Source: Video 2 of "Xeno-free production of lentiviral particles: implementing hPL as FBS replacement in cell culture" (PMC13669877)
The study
The authors wean HEK 293T cells (a human embryonic kidney line used to package lentivirus) from fetal bovine serum (FBS) to human platelet lysate (hPL), and compare cultures in 5% hPL, 5% hPL + 2.5% FBS, or 10% FBS.

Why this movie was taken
It is one of three time-lapses, one per medium, used to follow the cultures after seeding at equal cell numbers in 6-well plates. This one should be 5% hPL + 2.5% FBS. Single panel, label-free high-contrast brightfield (grey), 4x objective, automated microscope at 37 °C and 5% CO2; no fluorescent marker. The field is one of five imaged per well. Stated timing: one image every 30 min for 130 h in total; the file has only about 113 distinct frames, fewer than this implies, so the time per frame is unsure. No clock is visible in the frames shown. Scale bar printed in the frames: 100 µm.

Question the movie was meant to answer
How do the cells' shape, arrangement and coverage of the surface behave over time in this medium?

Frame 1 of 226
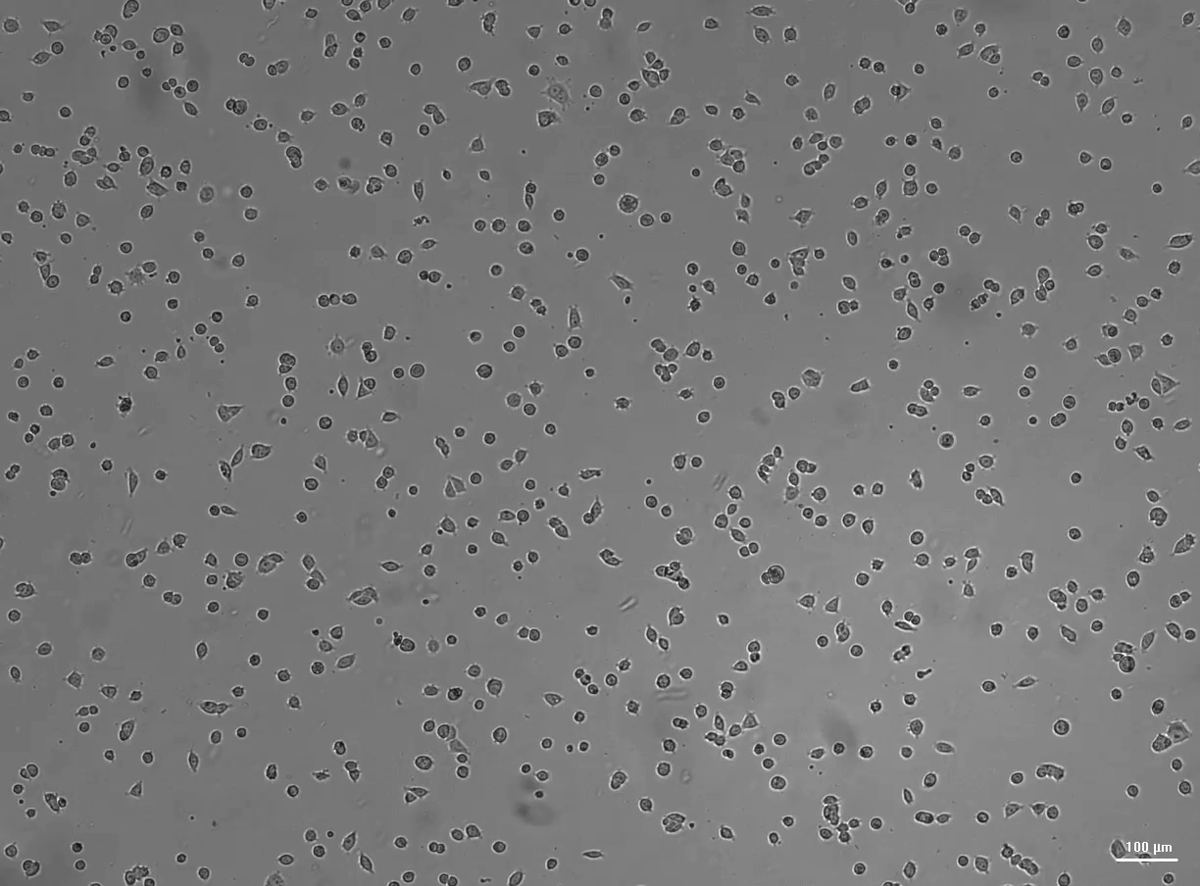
These are HEK 293T cells, an adherent human embryonic kidney line, in the first stage of settling onto plastic after being seeded as a suspension. To spread, such cells normally bind adhesion proteins such as fibronectin and vitronectin, adsorbed from the medium or made by the cells, through integrins; actin then pushes protrusions outward and the rounded body flattens. Attached cells divide, and their daughters tend to stay together through cadherin contacts, building islands that can merge into a sheet. Serum and platelet lysate both supply growth factors and adhesion proteins but in different proportions, so this medium, presumably 5% hPL with 2.5% FBS, could alter spreading, cell–cell cohesion and growth separately.

At this moment attachment is under way but uneven. Many cells are still round and compact, while others have put out short spikes, probably filopodia or early adhesive protrusions, and a minority have already become spindle-shaped or triangular, which implies anchorage and traction. The cells lie singly or in pairs and small clumps, with most of the surface bare and no islands yet. Touching pairs could be recent daughters or incompletely dissociated cells; one frame cannot tell. A few small dark, fragmented bodies are probably cells that died during harvest or seeding.

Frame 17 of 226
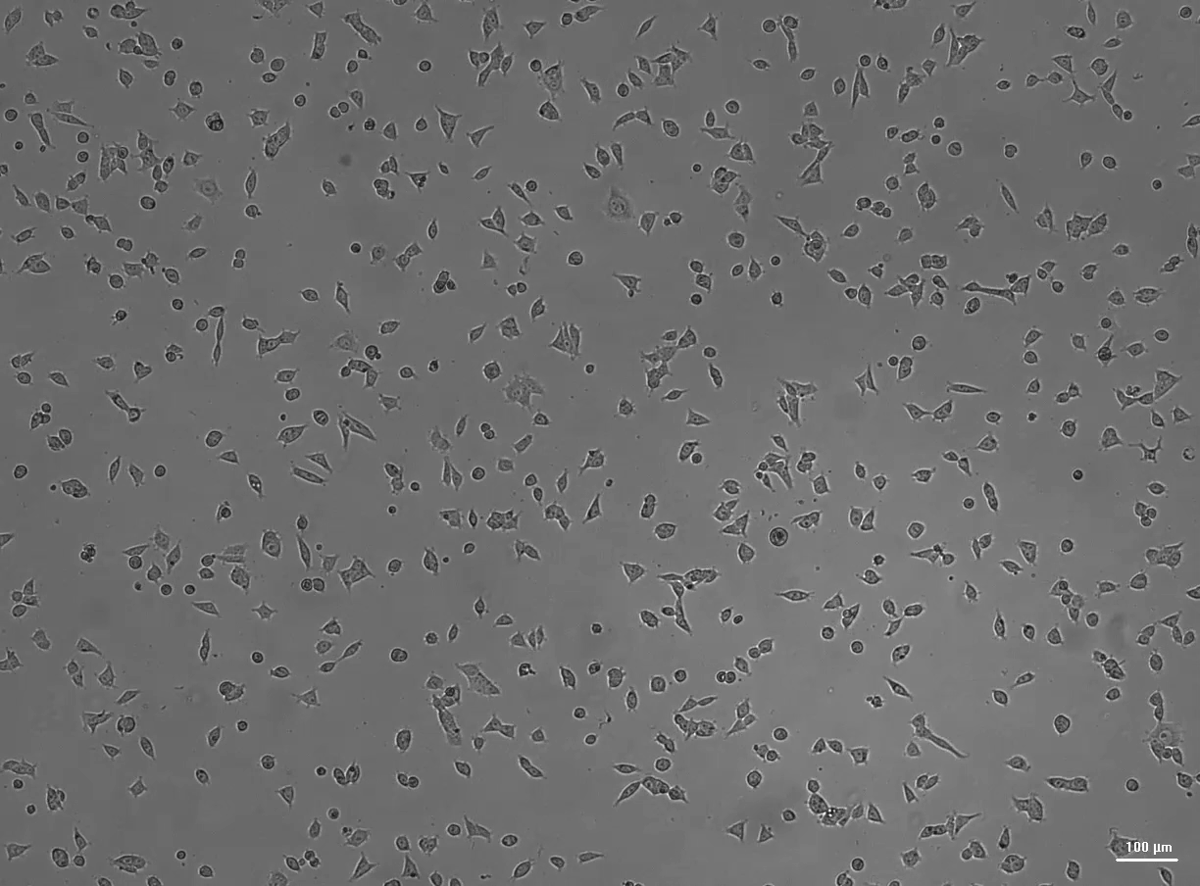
The cells are moving from attachment into spreading and polarisation. Many that were round have flattened into spindles, triangles or star shapes with pointed corners, probably where integrin adhesions hold the edge while actomyosin tension pulls the margins between them inward. The shift is gradual and unsynchronised: some cells elongate early, while many are still round at the end, so cells probably differ in how quickly they recover adhesion after harvest. One unusually large round cell has flattened into a broad, thin cell with a visible nucleus, whereas another stays round throughout, too long for ordinary mitotic rounding; it may be damaged or abnormally large.

Neighbouring cells now touch through their extensions, forming short chains and small, loose clusters. Late in the interval at least one single round cell becomes a touching pair that then elongates together, which fits a first division. Such pairs are few, so early grouping probably owes more to spreading and short-range crawling than to division. Most of the surface remains bare, and the clusters are not yet compact islands.

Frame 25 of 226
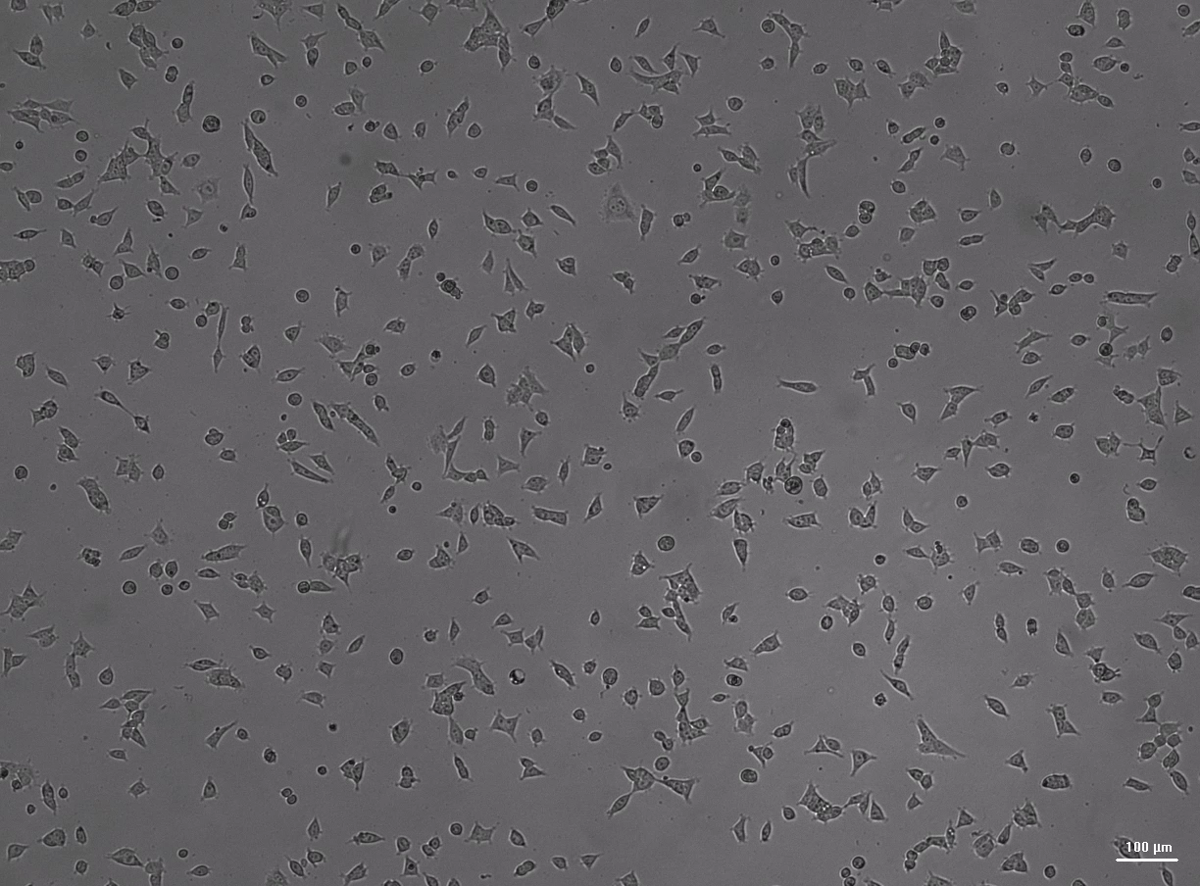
The attached cells are now pulling on the surface and on each other, so the culture is rearranging more than it is expanding. More cells are angular or elongated and fewer are round, and several loose clusters have lengthened into short cords or gained neighbours, which fits crawling followed by adhesion, probably cadherin-based. These contacts are not yet stable. Some joined cells move apart while a thin strand links them, and at least one such link is lost by the end. The strands could be adhesive tethers stretched by traction or bridges left after division; brightfield cannot separate these.

The broad, flat cell has become triangular, suggesting tension focused at its corners. Beside it a spread cell rounds up and is a touching pair by the next image or so, which fits mitotic rounding and cytokinesis, so division has begun in the spread cells too. The large round cell has shifted to the edge of a cluster without flattening, so it is probably only weakly anchored and was drawn or drifted there. Coverage gains only a few percent of the field, and bare plastic still dominates.

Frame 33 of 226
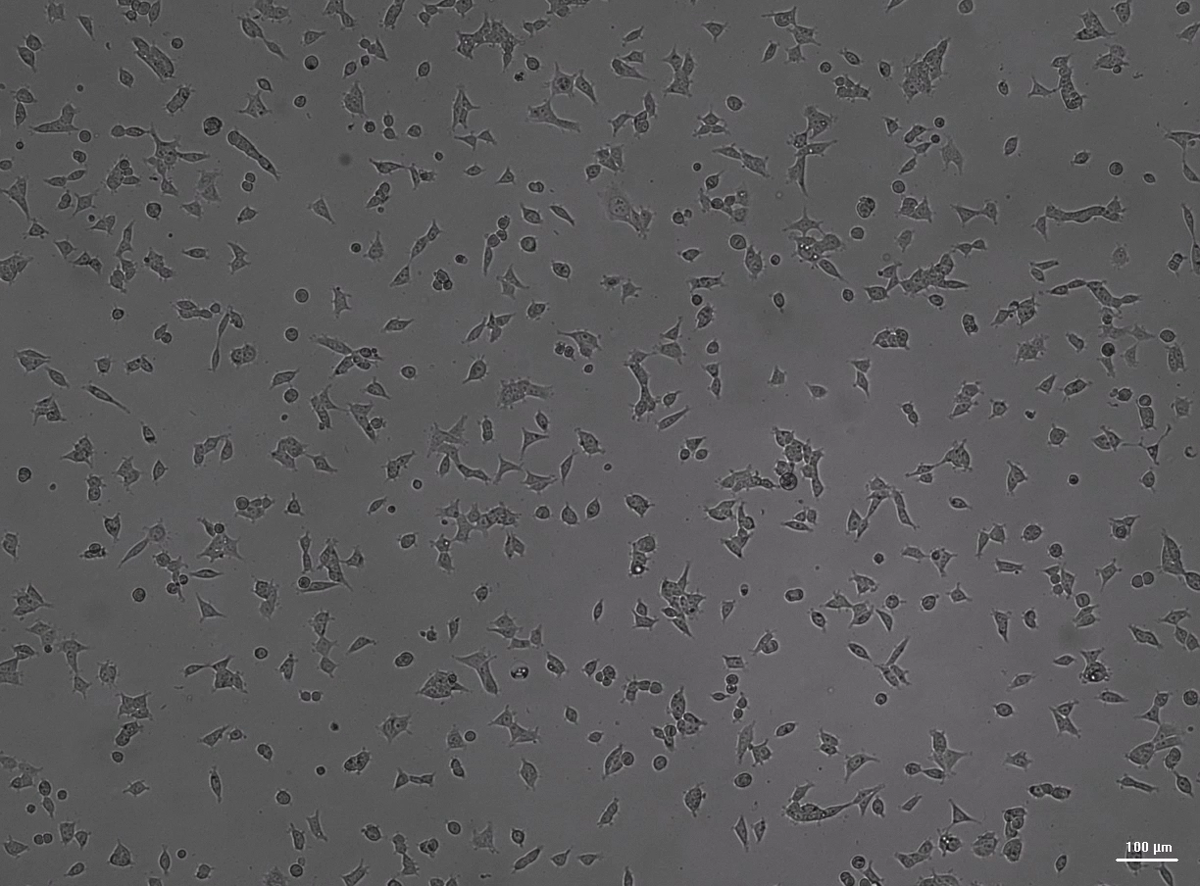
Division is now plain as a source of new neighbours, alongside crawling and adhesion. One spindle-shaped cell shortens and rounds, with a dark bar across its middle that is probably the metaphase plate, then appears as two tapered cells joined by a thin bridge, which separate by the end. Another nearby cell rounds and becomes a compact pair. Both sequences fit mitotic rounding, in which cells loosen adhesions and stiffen their cortex, followed by cytokinesis. The first shows that some of the thin strands noted earlier could be division bridges, although not every strand need be one.

Division still adds little to overall coverage. Cohesion changes more: several small cells link with an elongated neighbour into a curved cord, and a nearby cluster lengthens while others gain cells. Traction on shared junctions probably draws these groups into lines, but some cells at their ends still detach. The large round cell stays unflattened beside its growing cluster, while wide bare gaps persist between groups.

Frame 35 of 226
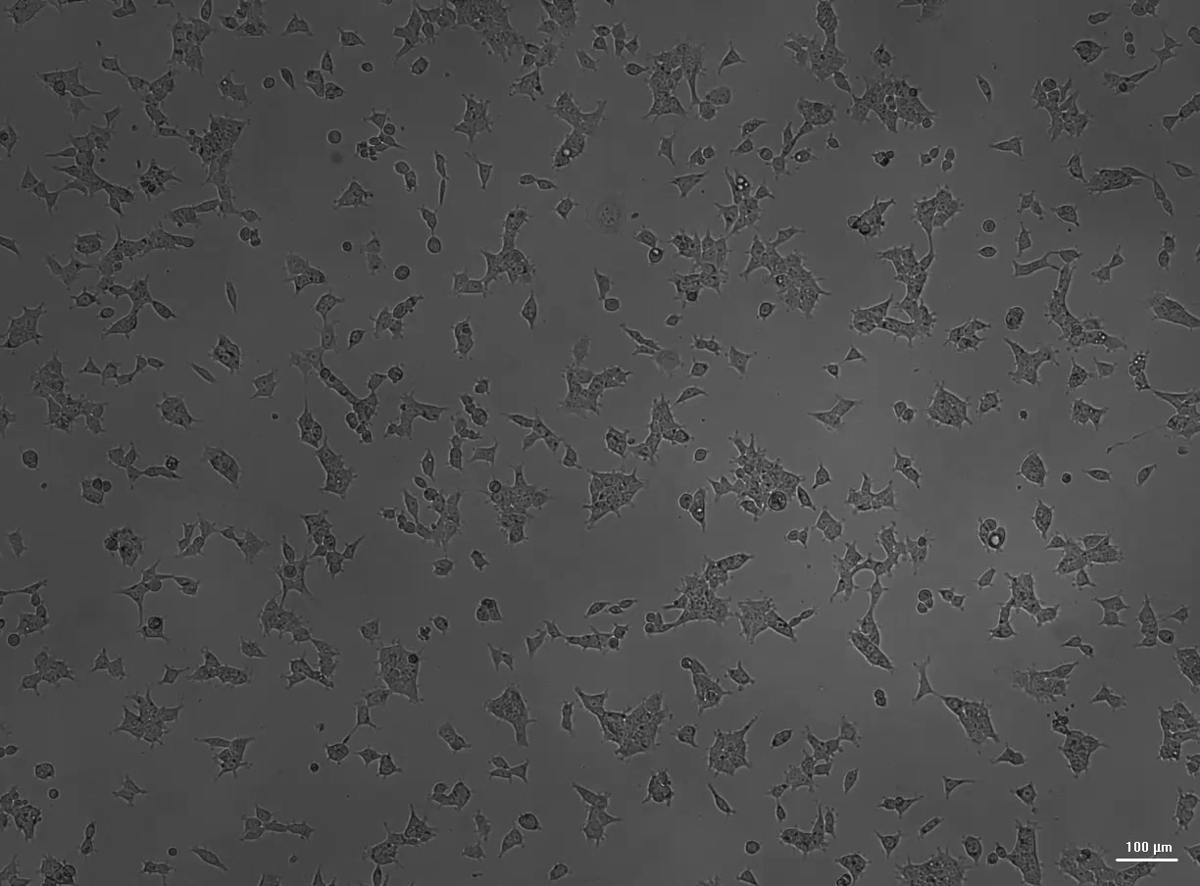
The cells have moved from loose cords to cohesive islands, but this step is too large to be ordinary crawling between consecutive images. Brightness also changes abruptly, so the recording probably skips time here and rates cannot be read. It appears to be the same field: the large round cell still sits, unflattened, beside its cluster, which is now a broad island.

Many islands now hold tightly packed cells with indistinct borders, while far fewer cells are single and round. Growth within groups probably reflects unseen divisions whose daughters stayed attached, plus capture of neighbours; the gap hides their shares. Cadherin junctions probably hold the interiors together, while spiky outer margins suggest edge cells still grip and probe the plastic. Narrow necks link some islands, and one group encloses a small bare pocket, consistent with merging of neighbouring groups. Cells gather more than they cover: wide bare gaps remain. A few cells contain bright, vacuole-like inclusions, possibly stress.

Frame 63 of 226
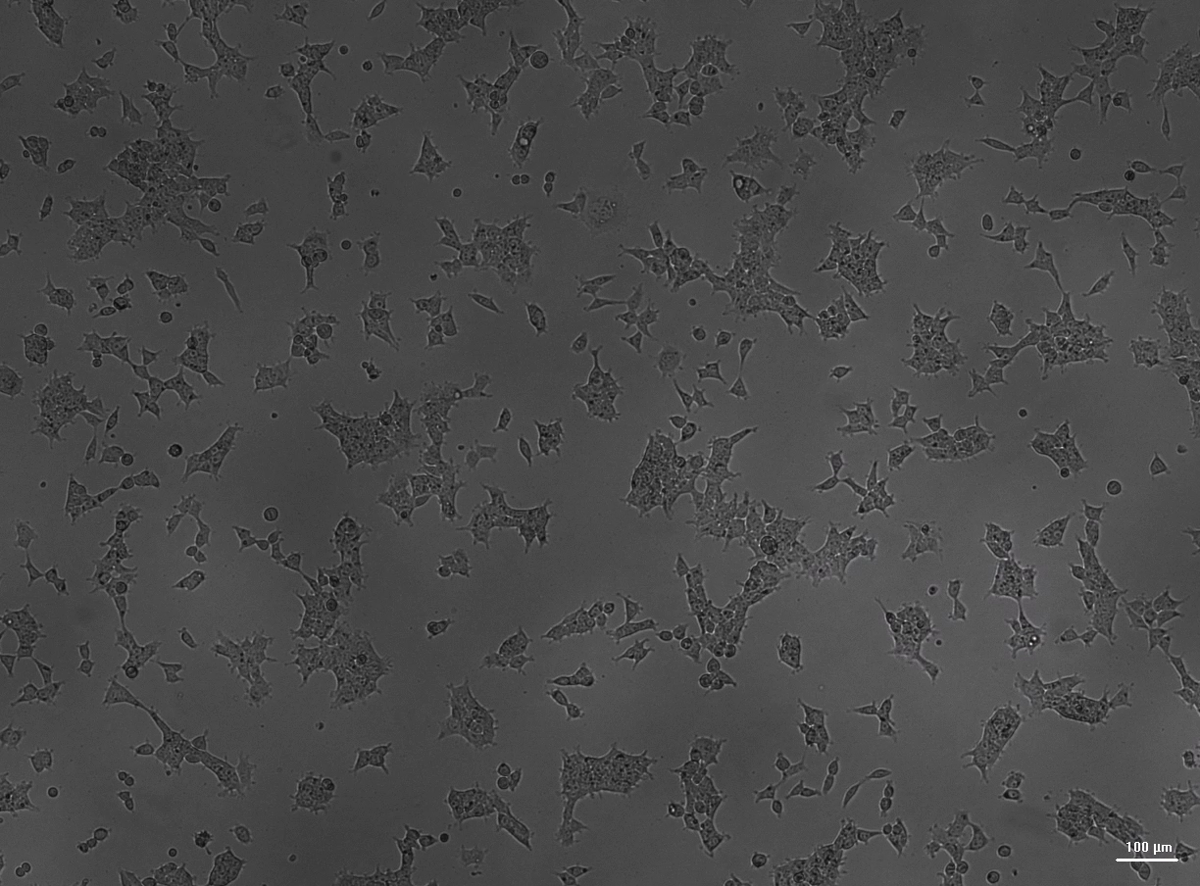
The islands are now growing by fusion as well as from within, while traction keeps reshaping and sometimes splitting them. The island holding the large round cell joins a loose neighbouring group and stays joined. Beside it, a hanging cluster stretches its connecting neck until it parts, then continues alone as a compact island. Near the end, two other islands meet and merge. Junctions therefore hold when tension is shared across many cells but can fail at a neck only a cell or so wide, probably where cadherin contacts are fewest.

By the end, patches are larger and more crowded, probably through division as well as capture, yet wide bare gaps persist: cohesion still outpaces spreading. Some islands look dark and dense, perhaps because their cells are squeezed taller or piled. A rounded group with a large vacuole-like inclusion flattens and grows spikes as the inclusion shrinks, so that apparent stress was probably reversible. The large round cell remains unflattened.

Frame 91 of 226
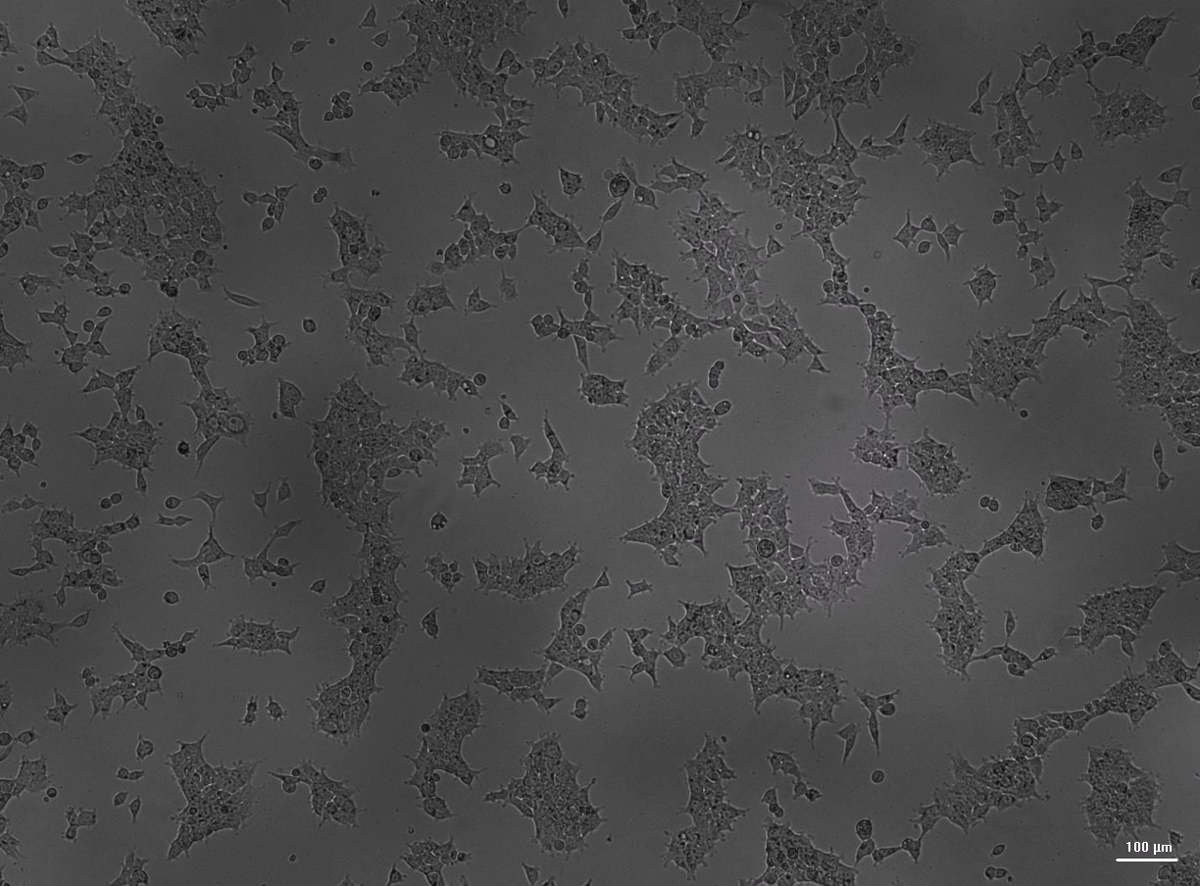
The islands are now linking into long bands, so cohesion is beginning to organise the culture into a network. One small island shows how: it first separates from its large neighbour, then elongates, and later bridges a cluster trailing cells toward it and a band on its other side. Junctions therefore remain exchangeable, probably because edge-cell traction breaks narrow contacts while new cadherin contacts capture whatever is within reach.

Where contact is broad, fusion goes further. The dense, dark island merges with its neighbour and the bare slit between them fills, then the merged mass looks less compact, as if its crowded cells had spread. Its link to the island holding the large round cell narrows, however. Division continues: one broad, thin cell rounds into a touching pair whose two halves then flatten side by side.

A second broad, flat cell, probably the one noted earlier since it lies in the same place, gathers neighbours on its edges, draws in to an oval and is round by the end; mitotic entry or loss of adhesion could explain this. The original large round cell stays unflattened, now surrounded by neighbours, and wide gaps remain between bands.

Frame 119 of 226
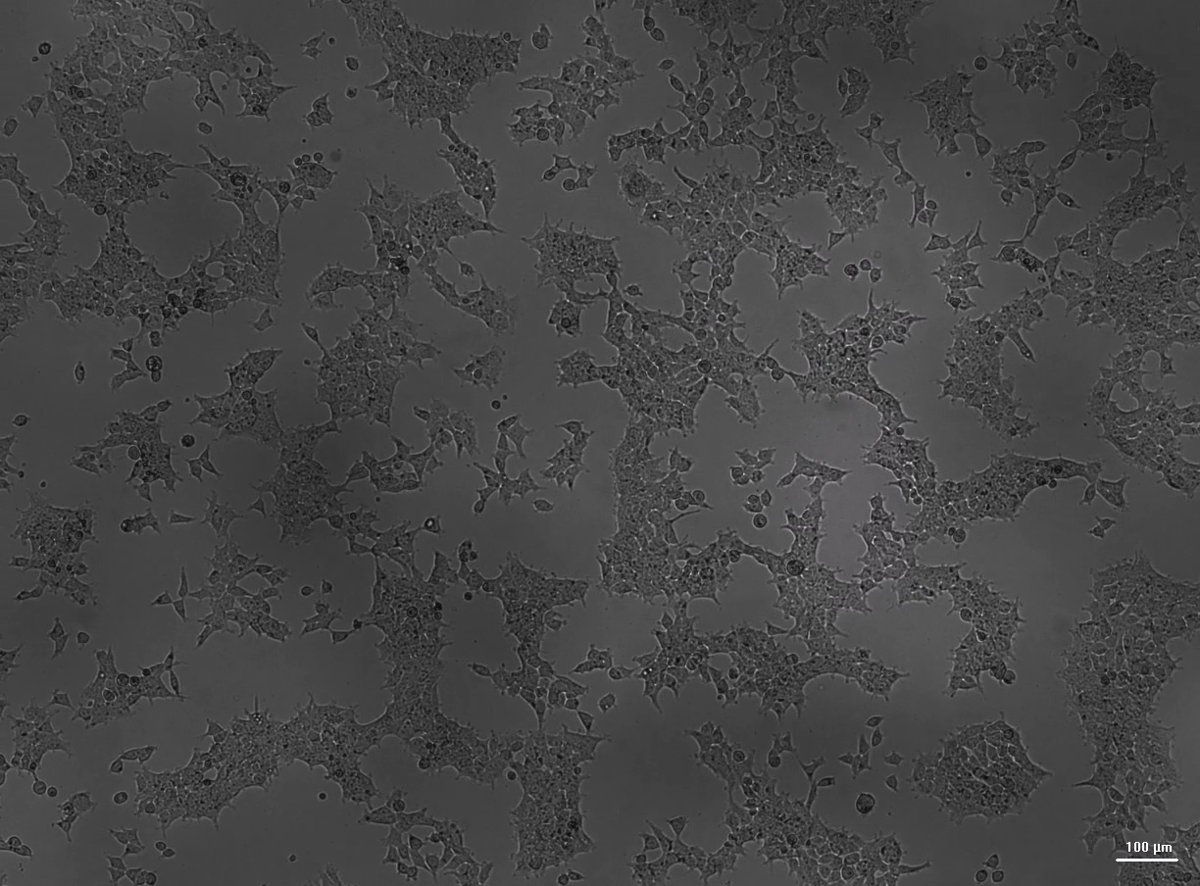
The islands are now joining into a branching network, and its links are being exchanged as it grows. An upper cord first has a broad connection to one neighbouring island. That connection thins and parts, while a fine tether from the same cord to another island holds, stays narrow for a while, then thickens into a multicellular band. Cells probably crawl or divide along a link that survives, spreading load over more cadherin contacts, whereas a link under pull with few junctions fails.

Short gaps close quickly: two adjacent small islands fuse early, two denser ones join alongside, and by the end these two masses have merged. Elsewhere a long band connects with islands beyond its tip, and linked groups now ring bare patches. Coverage rises from about two-fifths to half of the field, probably with continued division.

Two oversized cells behave differently. The once-broad cell that had rounded stays a smooth sphere about 35 µm across for nine images, then flattens again as one cell beside its neighbours, with no daughters seen; a failed or abandoned mitosis or a temporary loss of adhesion would both fit. The original large round cell still has not flattened inside its group.

